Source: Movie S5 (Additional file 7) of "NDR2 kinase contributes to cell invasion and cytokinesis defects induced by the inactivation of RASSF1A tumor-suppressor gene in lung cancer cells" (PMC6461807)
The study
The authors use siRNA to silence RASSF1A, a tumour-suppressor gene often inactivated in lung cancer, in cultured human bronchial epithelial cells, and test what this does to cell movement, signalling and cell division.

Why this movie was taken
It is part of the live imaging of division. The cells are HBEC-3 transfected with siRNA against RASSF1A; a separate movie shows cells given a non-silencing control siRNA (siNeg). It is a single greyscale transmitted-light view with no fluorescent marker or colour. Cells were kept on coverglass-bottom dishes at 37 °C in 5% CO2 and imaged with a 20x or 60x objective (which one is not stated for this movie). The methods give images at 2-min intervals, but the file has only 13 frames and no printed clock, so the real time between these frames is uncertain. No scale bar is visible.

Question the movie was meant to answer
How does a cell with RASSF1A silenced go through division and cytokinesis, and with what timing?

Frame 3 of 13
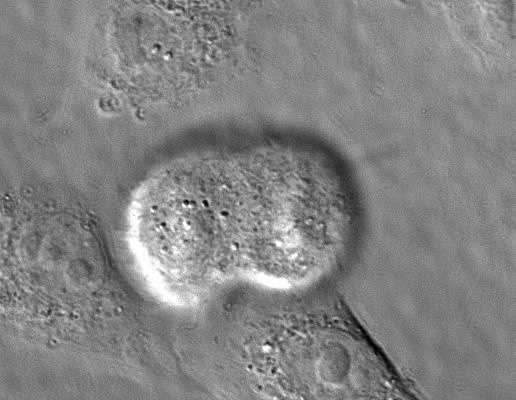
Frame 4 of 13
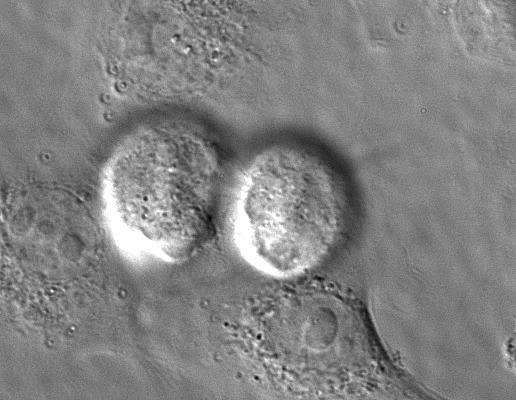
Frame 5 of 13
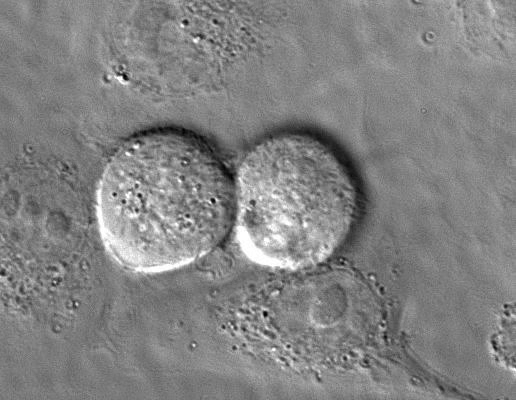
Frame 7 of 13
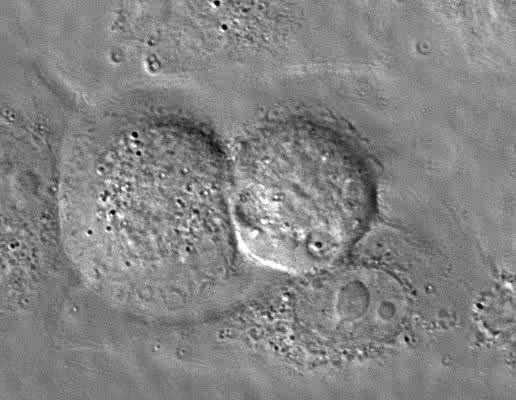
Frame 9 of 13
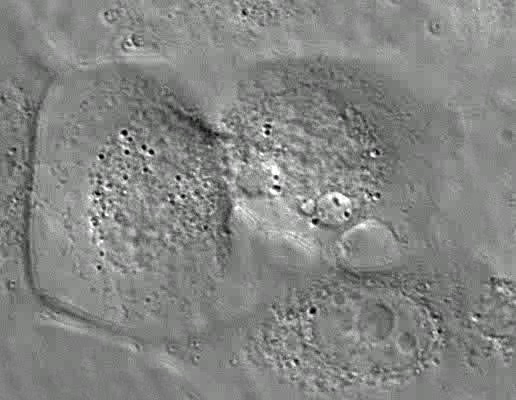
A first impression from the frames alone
The boundary is lost next to the flank that furrowed last. Seen: in frame 3 the lower flank is deeply indented and the upper only dented. In frames 9 to 13 the line fades just below the upper cleft, while the early, deep lower cleft persists. Established: one-sided ingression can place the midbody off centre, toward the late flank. Inference: an off-centre bridge near the upper cleft could be the weak point from which the two cytoplasms reconnect, so furrow geometry might predict where a division fails. The sides are matched by position in the field, and the pair could have turned between frames.

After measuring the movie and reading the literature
Lopsided pinching, but no sign of failed division
One dividing lung-airway cell pinches in deeper on one side, and the line between its daughters later fades, first near the slower side; one control cell looked similar in its last distinct image, so this is not evidence of where a division comes undone.

First, what could not be tested. Whether the daughters' cytoplasm reconnects needs a membrane or exchange marker; where the bridge lies needs a midbody marker; whether furrow geometry predicts failure needs many divisions. This movie has one cell, 13 frames and no marker.

A dividing cell is pinched in two by a contracting ring. The pinch is often lopsided, and the last bridge can then lie off centre. The reader proposed that the side pinching last became the weak point where this RASSF1A-silenced cell reopened.

The lopsided pinch is seen. In frame 3 the lower indentation is about 22-24 pixels deep and the upper about 9-13. In frame 4 the daughters look separate at the plane of focus.

The fading is partly as described. I compared the tone step along the dividing line with 70 paths per frame through ordinary cytoplasm. The line is detectable along its whole length in frames 9 and 10. In frame 11 the middle part is lost (0.086 of comparison paths are as strong), while the lower part remains. By frame 13 no part is reliable (0.10-0.13). So upper and middle fade before the lower, then all fade. The lower line, where it lasts, separates grainy cytoplasm from a smooth sheet.

One control cell helps, less than I first thought. It dents first on the right and its bridge is circled toward the left. In the last image its late side is near the comparison limit (13-15 against 13.4) and its early side clear (29-39). In the image before, the late side is not weaker (33-38 against 21-35), though the drawn ellipse contaminates it. So a late-side fade can occur without silencing, in 1 of 1 scorable control and one of two late images.

The only bridge candidate in the silenced cell lies about 60% of the way down the interface, away from the upper cleft. It could be a vesicle, so it weakens the proposal without refuting it.

The paper uses this movie for delayed abscission, about 40 against 24 minutes, and lists other movies as failures. Figures 5-7, S9, S10 and S12 do not report furrow symmetry. The nearest paper I opened found asymmetric closure in 20 of 21 MDCK cells; adhesion can also skew furrows.

I favour ordinary one-sided furrowing and respreading, about 70%. Reconnection of some kind stays possible, about 25% in all. The specific late-flank proposal is about 5%: its parts are known and its link is untested.

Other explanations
1. Off-centre bridge on the late (upper) flank reopens, the reader's proposal: about 5%. For: upper and mid line fade before the lower; the control's bridge lies toward its late flank, so that premise holds in 1 of 1 control. Against: the line is still detectable in the upper part at frames 9-10, and the one bridge candidate lies below the middle: a dark stub in frame 4 at about (209,222) and a break in the bright rim in frame 6 at y=214-222 (142-145, against 211 above and 241 below), about 60% down an interface of y about 150-260. It may be a vesicle, and it then lies near the lower end of the zone that later fades, so it does not refute the idea.

2. Furrow regression with cytoplasmic reconnection unrelated to the late flank: about 20%. For: no reliable line in frame 13; granules near the faint zone; 17 of 45 failures lacked abscission, as read from Fig. 6b. Against: the file list does not call this movie a failure; no organelle was seen crossing, though crossing was not tracked.

3. Pair rotation swapped the flanks: about 5%. In-plane turning looks small by eye, not measured; roll about the long axis is untested.

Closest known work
Nearest: PMC9683116 (opened). Non-confluent MDCK cells close the ring asymmetrically in 20 of 21 cells (13 asymmetric, 7 highly asymmetric); its other cell lines did not. Same: one-sided ingression in cultured epithelial cells without junctions. Different: not HBEC-3, no RASSF1A, no link to later boundary loss. What is left as new is only the untested link from late flank to site of opening.

PMC4949487 (opened): adhesion makes furrows asymmetric from bottom to top in HeLa and MDCK, midbody at varying heights. Different: vertical axis, no reopening.

PMC12013513 (opened): anillin-dependent unilateral furrowing in the C. elegans zygote; unilateral ingression contributes to robust embryonic cytokinesis. Different: embryo.

PMC6461807 (source, opened): delayed and failed cytokinesis after RASSF1A loss, no furrow geometry.

PMC6983721 (abstract only): reproducible furrow asymmetry in worm embryos.

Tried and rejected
Automatic segmentation with hull defects: neighbours merged. Windowed edge strength: texture too strong late on. My earlier statement that the upper line exceeds the null in frames 9-11 was narrowed after a larger null: it holds in frames 9-10, and in frame 11 only for the uppermost part. My earlier use of the control as decisive was withdrawn: the same path method agrees in its last image but not in frame 9. Duplicated frames in the main movie: none; the control file shows frames in look-alike pairs, so about six distinct times. Failure movies as a repeat test: not scorable. Literature searches for a link from furrow asymmetry to failure site: none found.

